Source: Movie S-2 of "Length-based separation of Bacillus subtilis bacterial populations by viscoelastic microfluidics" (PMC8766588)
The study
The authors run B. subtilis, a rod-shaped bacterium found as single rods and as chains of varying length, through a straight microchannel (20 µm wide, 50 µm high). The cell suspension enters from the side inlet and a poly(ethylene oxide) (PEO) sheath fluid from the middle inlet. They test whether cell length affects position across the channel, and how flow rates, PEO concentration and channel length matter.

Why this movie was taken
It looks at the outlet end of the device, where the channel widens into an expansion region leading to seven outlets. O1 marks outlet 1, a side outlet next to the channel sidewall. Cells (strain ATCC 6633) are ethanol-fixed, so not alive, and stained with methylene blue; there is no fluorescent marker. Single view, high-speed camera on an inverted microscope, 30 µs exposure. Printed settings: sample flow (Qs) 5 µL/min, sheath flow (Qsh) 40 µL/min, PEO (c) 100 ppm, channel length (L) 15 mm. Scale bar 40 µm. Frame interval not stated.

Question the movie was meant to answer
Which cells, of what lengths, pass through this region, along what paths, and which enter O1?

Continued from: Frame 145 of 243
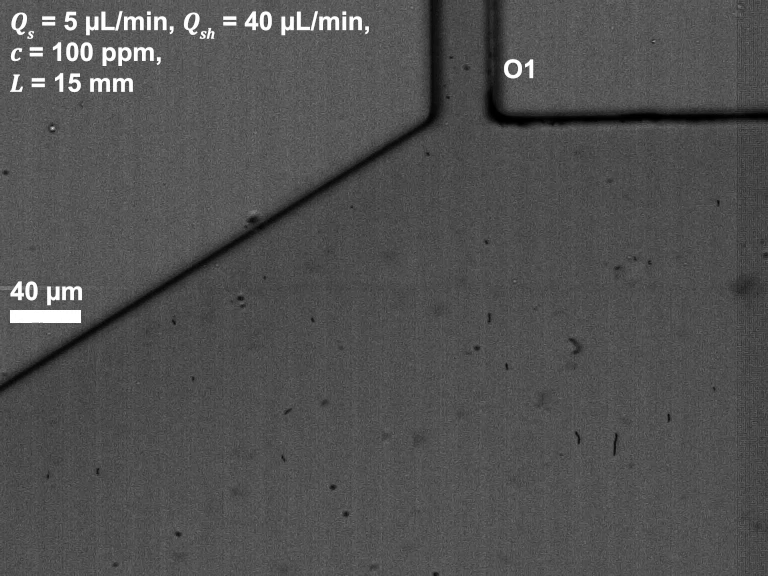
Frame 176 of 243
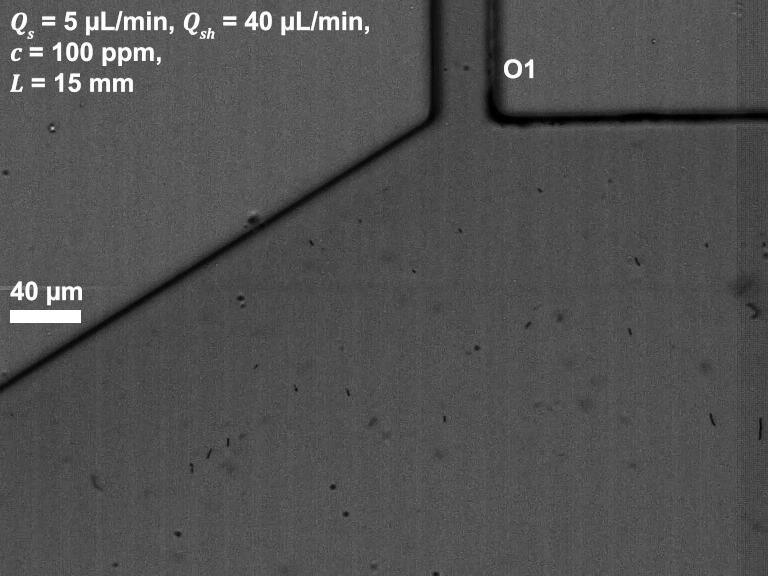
The longest form, probably a chain, has now been carried to the downstream edge of view, far inward of O1, so its passage shows that this chain avoids O1. It advances about 81 µm and its companion about 75 µm, still crosswise, with their gap growing to about 27 µm. The companion's bend straightens, probably because it rolls to show the bend edge-on, though a flexible joint is possible. By contrast, the curved form keeps its bend over about 101 µm.

The speck that was below O1's mouth is drawn in near frame 151 and passes out of view up the outlet, and a fainter one follows. Some short cells miss O1: one passing its mouth moves only about 41 µm and goes inward, consistent with O1 drawing only from closer to the wall. Three rods of about 5–7 µm arrive crosswise in close file well inward of the wall, followed in almost the same lane by a curved form that looks about 10 µm long, though defocus exaggerates its length. Lanes there overlap in length, so separation is not clean, yet the layer beside the wall has carried only objects up to about 4 µm. No long form enters O1.

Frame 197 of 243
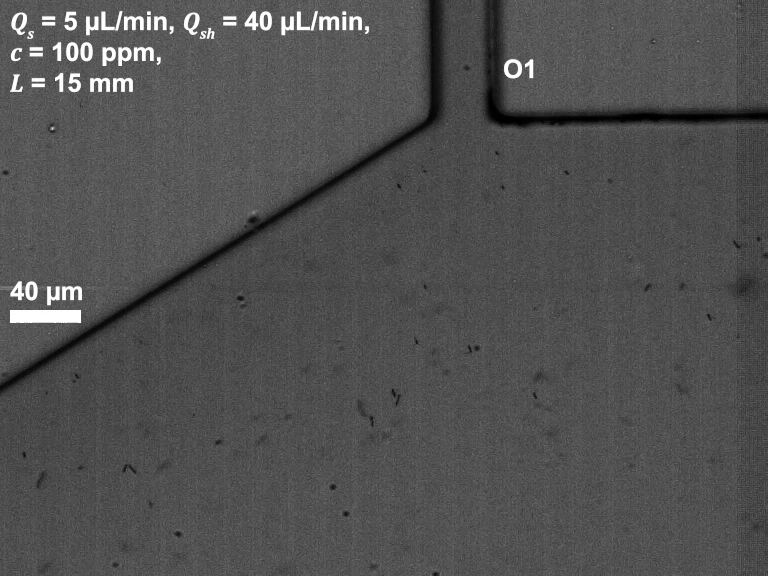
The flow still carries the fixed cells in independent layers, and a blurred curved form, apparently about 10 µm long, catches three shorter rods from behind. It travels about 155 µm and reaches the rearmost rod, which moves about 105 µm, while the front two close into a V without visibly deflecting. Elsewhere, two short rods keep formation, both covering about 73 µm. These pairings again fit fluid layer better than length. A new V-shaped outline entering upstream could likewise be two overlapping rods or one kinked chain.

The long form leaves view. Its companion's bend, which had straightened, reappears facing the opposite way before it too exits. A rod with a fixed bend that rolls about its long axis would show this mirror image; swinging at a joint is possible but less likely, because the bend keeps a similar size each time.

Near O1, a short rod-like cell rises steeply about 47 µm to just below the inner corner of the mouth, and another follows about 59 µm along the sloping wall. Both are candidates for collection, but neither has entered. Only the stuck speck remains clear inside O1.

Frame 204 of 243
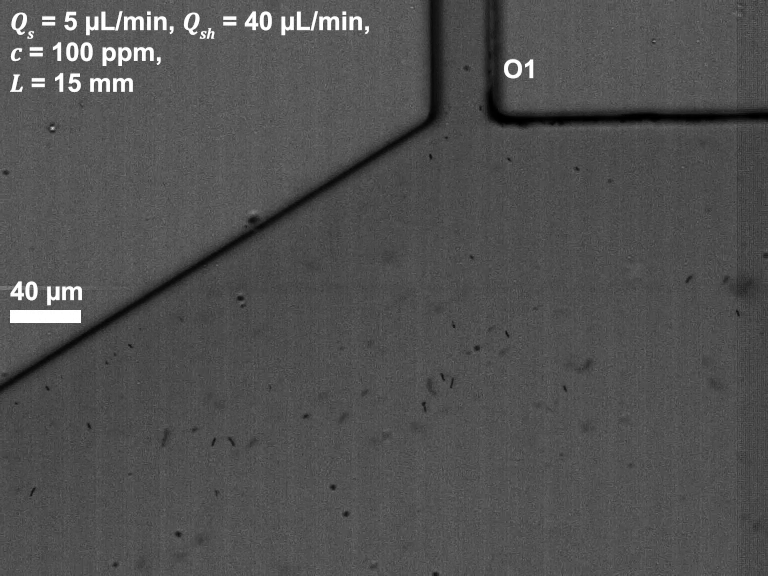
O1 provides the informative event: it takes in a short rod-like cell. The one that was below its inner corner, about 3 µm long, rises about 27 µm, rounds that corner and now lies just inside the mouth. The following short rod moves about 25 µm along the sloping-wall side to lie just below the mouth, behind a speck. Short cells from the layers nearest the wall do therefore reach O1.

The stream is still carrying the other fixed cells passively in independent layers. The V-shaped outline near the entry has opened into two rods about 10 µm apart after travelling roughly 50 µm, so it was two overlapping cells, not a kinked chain. The front pair ahead has likewise parted into two nearly parallel rods. The blurred curved form moves about 41 µm and slips past the rearmost short rod, which covers about 31 µm, again without visible deflection. Two short rods farther downstream keep formation, each advancing about 24 µm.

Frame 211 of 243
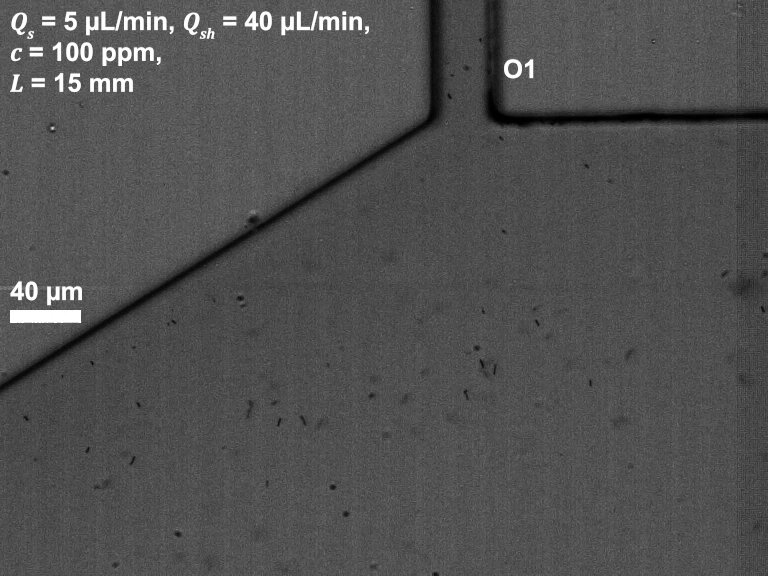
O1 draws in fluid from the layer beside the sidewall, and it now takes its most clearly readable short cell. The rod waiting below the mouth moves about 36 µm into O1, still a short rod of roughly 3–4 µm, with the speck ahead of it advancing about 35 µm. The short cell that rounded the inner corner continues up the outlet ahead of them. Both fit short cells staying near the wall, although other short rods have missed O1.

Below the wall separating O1 from its neighbour, a small rod-like object creeps about 13 µm toward that wall, bending slightly back toward O1, while another farther inward drifts about 6 µm the other way. The stream probably divides between them, so a small difference in lane decides the outlet.

In mid-field, the blurred curved form covers about 33 µm and overlaps a front rod, which moves about 23 µm, without visibly deflecting it. The two rods from the former V widen their gap from about 10 to 14 µm.

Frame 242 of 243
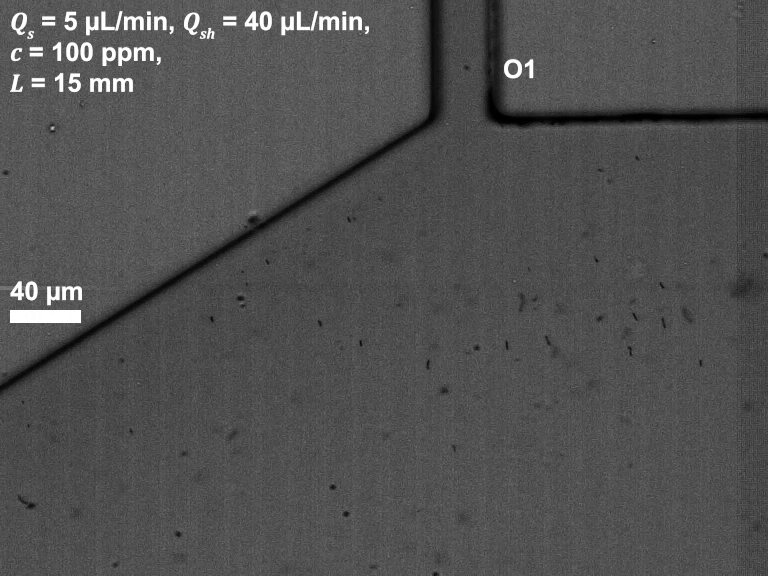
O1 has now carried off its readable short cells. The 3–4 µm rod moves up the outlet and leaves view, touching the speck ahead of it on the way out, so their brief longer outline is not a chain. The small rod-like cell that had been creeping at the dividing wall also turns into O1, passes up its inner side and is gone by about frame 228, while its neighbour farther inward drifts on toward the inner outlets. That split confirms that a small difference in lane decides the outlet for cells of the same length. Only the stuck speck remains clear inside. A pair of small specks or short cells moves about 115 µm along the sloping wall toward O1 without reaching it, while another small object drifts about 64 µm past its mouth.

Elsewhere the fixed cells still follow independent layers. The blurred curved form covers about 117 µm against 90–99 µm for the three short rods it had overlapped, and it emerges ahead of them. The two rods from the former V widen their gap to about 24 µm.

A form about 10 µm long enters well inward of the wall, either a chain or a rod overlapping a speck. Its lane fits length sorting, but short rods also take inner lanes. O1 thus collects only short cells and specks, and no clear long chain, while many short cells still leave by other outlets.

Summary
*B. subtilis* that divide without separating form chains. Ethanol fixation preserves this mix and stops growth and swimming, so only fluid forces move the cells. Elastic stress from the PEO should shift longer chains further from the wall upstream; in viscoelastic channel flow the elastic force toward the centreline rises steeply with particle size [PMC8433399]. The expansion then fans those lanes toward the outlets. Frame interval is unknown and frames are regularly repeated, so times are frame numbers and apparent pauses are not flow pulses.

In frames 1–53, rods of mixed length pass O1 in a band away from the sloping wall, most lying crosswise. Neighbours of different length often keep pace, while others overtake without deflecting, so speed depends mainly on fluid layer. The longest form (12–13 µm, probably a chain) appears by frame 83 beside a bent rod of about 7 µm, crosses the field far inward of O1, and has left by frame 197. A curved form about 10 µm long takes a lane nearer the wall (frames 114–176). Small objects enter O1 repeatedly (frames 10–19, 70–81, 100–111, 129–161), and three short rod-like cells enter at frames 203–204, 210 and 216; all have left view by frame 228.

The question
Short rods (about 3–5 µm) and longer forms (about 7–13 µm) both pass through, rising along the diverging stream toward inner outlets. O1 collects only small objects: about a dozen in-focus specks and short cells, none longer than about 4 µm, plus one blurred object whose length cannot be read (frames 47–53). Many specks could be short cells, end-on cells or debris.

Length does rise with distance from the sloping wall. Measured across the middle of the slope, tracked objects within 30 µm of the wall are all about 4 µm or shorter, and those beyond 90 µm have a median of about 5 µm and reach about 12 µm (rank correlation about 0.6, also among sharp objects alone). Two companion recordings at the same settings show the same gradient, with the longest chains nearest the centreline. This supports sorting by length before the expansion. It is not clean: short rods also miss O1 (53, 176, 242) and share inner lanes with longer cells, so O1 holds short cells but does not collect all of them. Septa are unresolved, and the other outlets are not shown here.

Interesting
Bends flip in mirror image. The longer rod (frames 1–12), the hooked rod (8–70) and the 7 µm companion (87–187) each straighten and then bend to the opposite side by a similar amount; the companion does so three times, about every 27 frames. A rigid, fixed bend rolling about a long axis that lies across the flow would do this, driven by shear over the channel depth. My confidence is fairly high; swinging at a septal hinge is less likely. Imaging from two angles, comparing fixed and live chains, would settle it.

Most rods lie crosswise, and the angle to their path rises from about 55° near the entry to nearly 80° farther on, so widening flow turns them. Some are already crosswise on entering view, and one stays along its path (12–53), so starting angle, depth or PEO upstream may also matter. Imaging orientation along the channel, with and without PEO, would help.

Shape may affect lane. The curved form travels well wallward of the straight long form (114–145), so a chain's bend, and not only its contour length, might alter its sideways migration. My confidence is low: this is one comparison, the curved form is slightly defocused, and starting positions are unknown. Tracking many chains upstream, scored for length and curvature, would test it.

